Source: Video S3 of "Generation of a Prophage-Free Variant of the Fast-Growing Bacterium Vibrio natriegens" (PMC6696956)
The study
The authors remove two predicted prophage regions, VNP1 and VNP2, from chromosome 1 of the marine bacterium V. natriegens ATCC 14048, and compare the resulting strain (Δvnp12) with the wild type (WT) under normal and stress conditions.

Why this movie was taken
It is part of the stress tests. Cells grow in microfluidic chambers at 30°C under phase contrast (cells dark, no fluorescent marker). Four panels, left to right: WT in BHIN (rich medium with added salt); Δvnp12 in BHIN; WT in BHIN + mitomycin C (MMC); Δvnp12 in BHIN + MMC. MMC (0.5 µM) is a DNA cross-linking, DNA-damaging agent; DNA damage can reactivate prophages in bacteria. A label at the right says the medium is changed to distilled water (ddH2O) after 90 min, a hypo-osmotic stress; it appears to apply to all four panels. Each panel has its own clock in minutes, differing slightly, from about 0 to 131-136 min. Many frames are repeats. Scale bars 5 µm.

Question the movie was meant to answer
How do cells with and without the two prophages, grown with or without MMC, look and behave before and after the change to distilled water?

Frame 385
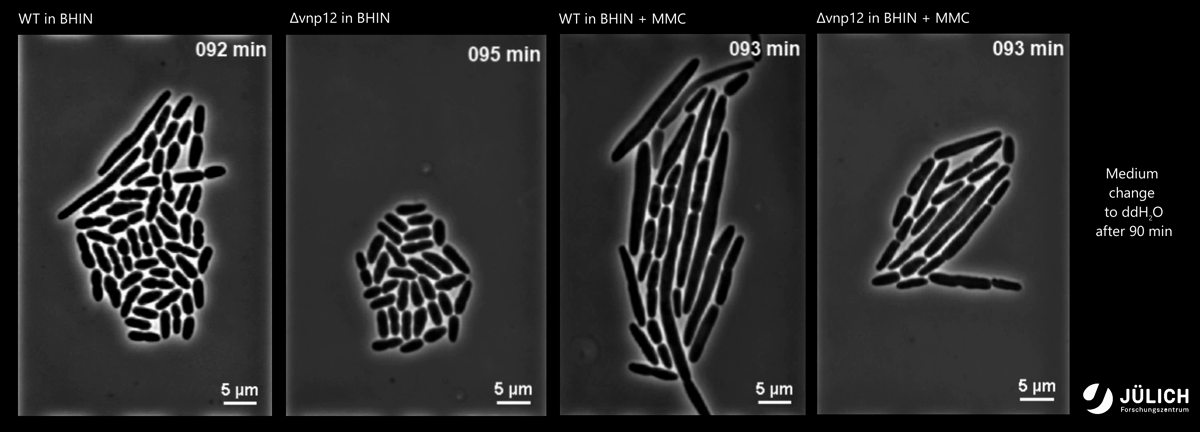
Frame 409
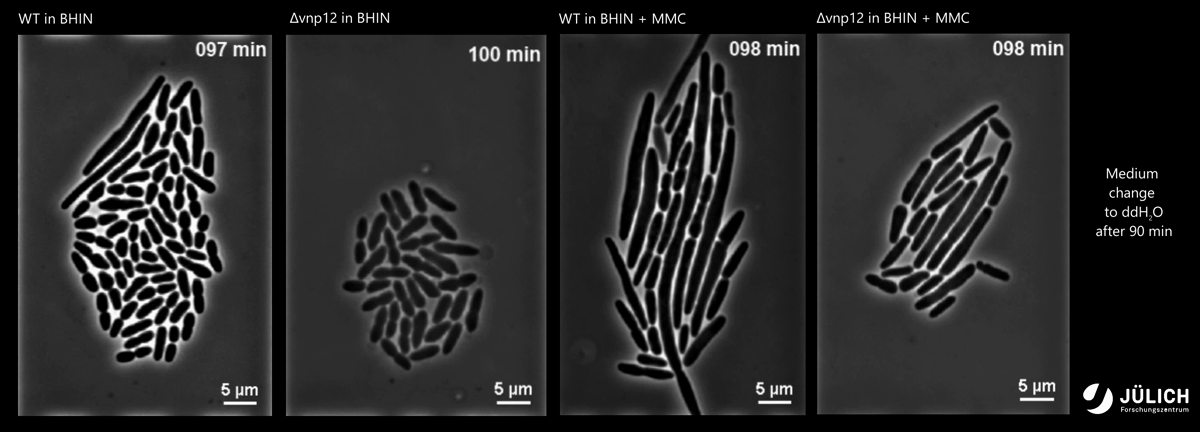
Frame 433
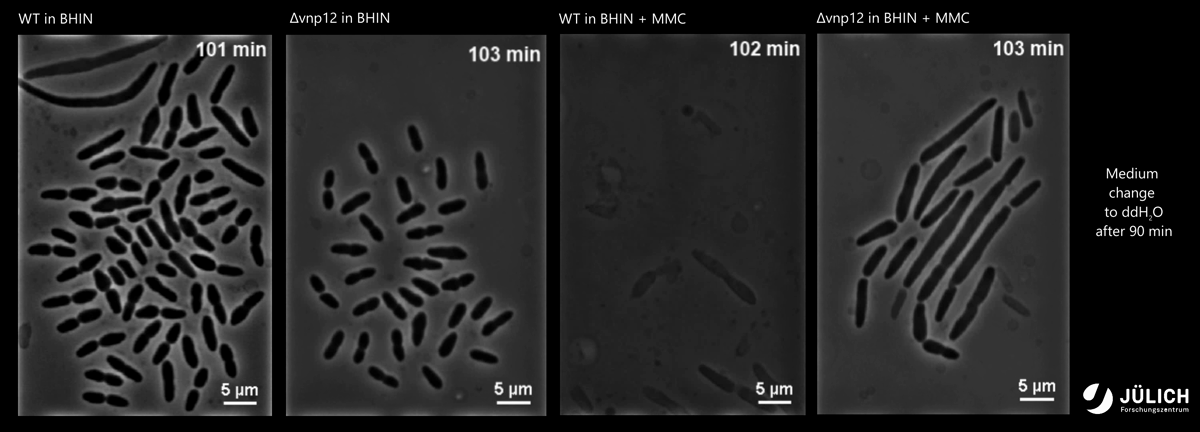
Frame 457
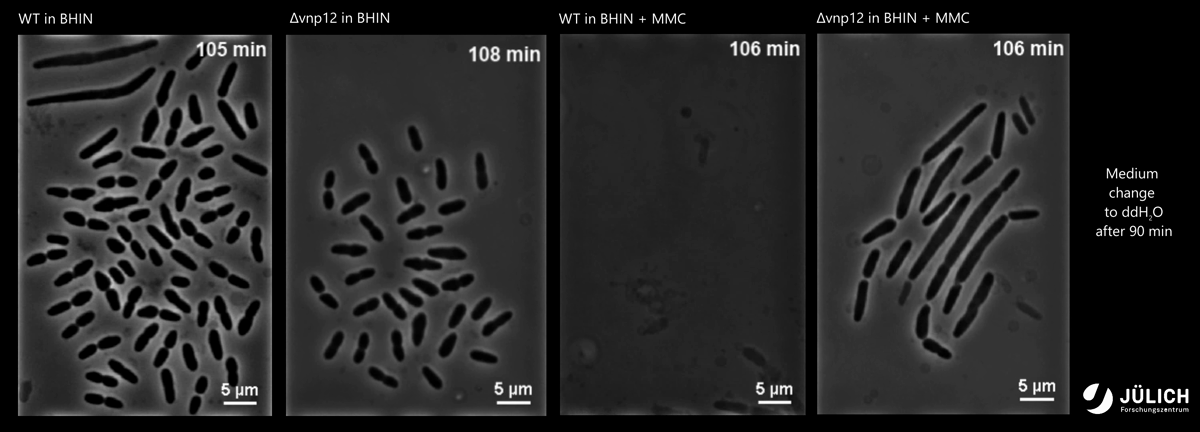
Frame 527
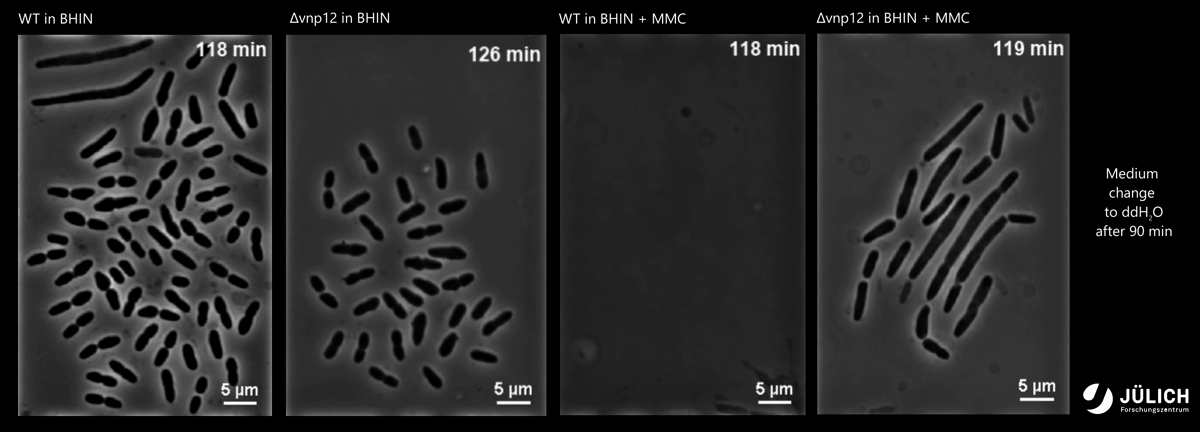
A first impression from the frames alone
Two kinds of envelope failure: treated wild-type ghosts lose rod shape and disperse, while paled cells elsewhere keep their outline. Seen: between 98 and 100 min most treated wild-type cells disappear. The pale remnants go from rod outlines to curled or broken scraps by 104-106 min and then vanish. Paled cells in untreated wild type (one rod from 108 min, others at 126-128 min) and in treated Δvnp12 keep rod outlines for many minutes. Established: an intact sacculus keeps its shape when only the membrane leaks, while phage endolysins degrade the wall. Inference: the treated wild-type wall itself may already have been weakened, for example by early or low-level prophage lysis proteins, before capsid signal is expected. The rod outline persisting or not would then be a simple label-free readout of wall versus membrane failure. Flow stripping the ghosts apart is the main alternative.

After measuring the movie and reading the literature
Prophage-carrying cells burst in water; ghost shapes vary
In one chamber, DNA-damaged bacteria that carry prophages burst within minutes of a switch to water while prophage-free ones mostly survived, but only about half of the clearly visible remains had lost their rod shape, too mixed to tell wall failure from membrane failure.

Wild-type Vibrio natriegens carries two prophages that wake after DNA damage. Here cells with and without them, treated or not with mitomycin C, are switched from salty medium to water. The first reader saw treated wild-type remains fall apart while pale cells elsewhere kept rod outlines, and inferred wall failure against membrane failure.

What counts against this comes first. The tests that would decide it (wall and membrane labels, lysin deletions, equal flow, replicates) cannot be run on these movies. By my own unblinded eye count, 3 of 6 fully visible treated wild-type remnants at 102-104 min are rods and 3 of 6 are not; including pieces cut by the edge or scale bar, 7 of 10 are rod-like. One rod kept its axis ratio (7.7, then 7.2), another its solidity (0.92, then 0.93), while a folded one measured 0.61. Odd remains also appear elsewhere: 1 of 4 pale objects in treated prophage-free cells is curved and later clumpy, with round discs nearby, and untreated wild type shows a curled ghost and granular debris. Its 4 of 4 late-paled sites stay rod-shaped, but they pale at 108-128 min, long after the burst.

The main event is real, in one chamber. Treated wild-type dark area fell from 11,696 pixels at 98 min to 1,608 at 100 and 7 at 102; the treated prophage-free panel dipped and recovered, and neither untreated panel collapsed. Chamber marks stayed in place. Pictures change only every 2-2.5 min, so bursting was not seen, and most cells never appeared as ghosts.

The cause is untested. Prophage-dependent weakening is likely: without water, treated wild type in Video S2 gained dark area up to 179 min with no fall. But λ ghosts made with a wall-cutting endolysin usually still look like rods for a time, so a rod does not show an untouched wall. E. coli without phage can also burst or leave faint ghosts in hypo-osmotic shock. Medium flowed at 300 nl/min, and the treated wild-type colony reached out of both chamber ends while the prophage-free one was compact, so dispersal may be flow. None of 3 other movies has a water switch.

The paper already reports the lysis and names lysins or holins as likeliest cause; Fig. 3B shows it, and no supplementary figure does. What is left as new is a mixed set of ghost shapes from one chamber, which does not separate wall from membrane failure.

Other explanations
1. Endolysin had already cut the wall (the reader's idea). For: 3 of 6 fully visible ghosts folded, clumped or scrappy. Against: 3 of 6 are rods; λ ghosts made with endolysin keep rod shape; curled or clumped remains also in treated Δvnp12 and in untreated wild type. Contributor, about 30%.
2. Flow and mechanical shredding of emptied cells. For: 300 nl/min flow, chamber height at least 1.15 µm; remnants shift between samples; the treated wild-type colony reached out of both chamber ends, treated Δvnp12 was compact; a Δvnp12 ghost was carried off too. Against: flow was not measured, and no equal-flow control exists. Contributor to dispersal, about 70%, not exclusive of 1.
3. Turgor bursting alone gives two fates. For: E. coli lacking mechanosensitive channels shows bursters gone in < 0.2 s and leakers that leave a faint ghost, without phage. Against: does not explain the strain difference. For ghost diversity, about 35%.
4. Time of failure, not kind: treated wild type fails at once, untreated wild-type cells pale at 108-128 min, so the compared ghosts met different shock and flow. For: those times. Against: treated Δvnp12 pale rods already at 100-103 min. About 30%.
5. Long MMC filaments are weaker. Against: filaments in treated Δvnp12 and two in untreated wild type survive. About 10%.
6. Artefact or splice. Against: fixed marks persist and debris is visible. Below 3%.

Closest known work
Nearest: PMC6696956 (opened, source): same lysis, same lysin/holin explanation. Left as new: only the mixed ghost shapes, which it does not describe.
PMC10865782 (opened): λ lysis by holin, endolysin and spanin usually leaves ghosts that at least temporarily keep rod shape; spanin mutants turn spherical. Same: ghost shape after prophage lysis. Differs: E. coli, no water shock. Undermines the proposed readout.
PMC3869158 (opened): hypo-osmotic shock of E. coli lacking mechanosensitive channels, microfluidic; bursters and leakers, mostly cell-shaped ghosts. Same: different ghost fates on downshock. Differs: no phage.
PMC4834629 (opened): P. aeruginosa explosive lysis through a prophage endolysin, rod to round to annihilation, also with MMC. Differs: no water switch; round stage not seen here.
PMC5589764, PMC8958291, PMC10710452 (search openings only): prophage lysis with vesicles or DNA release.

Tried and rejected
Full-stack differencing ran out of memory, redone per panel. Local-contrast counts merge touching cells and are lower estimates only. Automatic ghost lists include debris, so ghosts were counted by eye. A pale long filament in untreated WT was suspected to lyse; rejected, filaments are dark again at the top in the next samples. Debris there shows some lysis of unseen source. Video S2 shows amorphous pale Δvnp12 shapes from about 216 min without prophages: against rod loss being phage-specific, though crowded and much later. The dark-area fall after 179 min in Video S2 occurs in both strains and is not read as lysis. Among titles and openings from six searches none used ghost shape as a wall/membrane readout in V. natriegens.

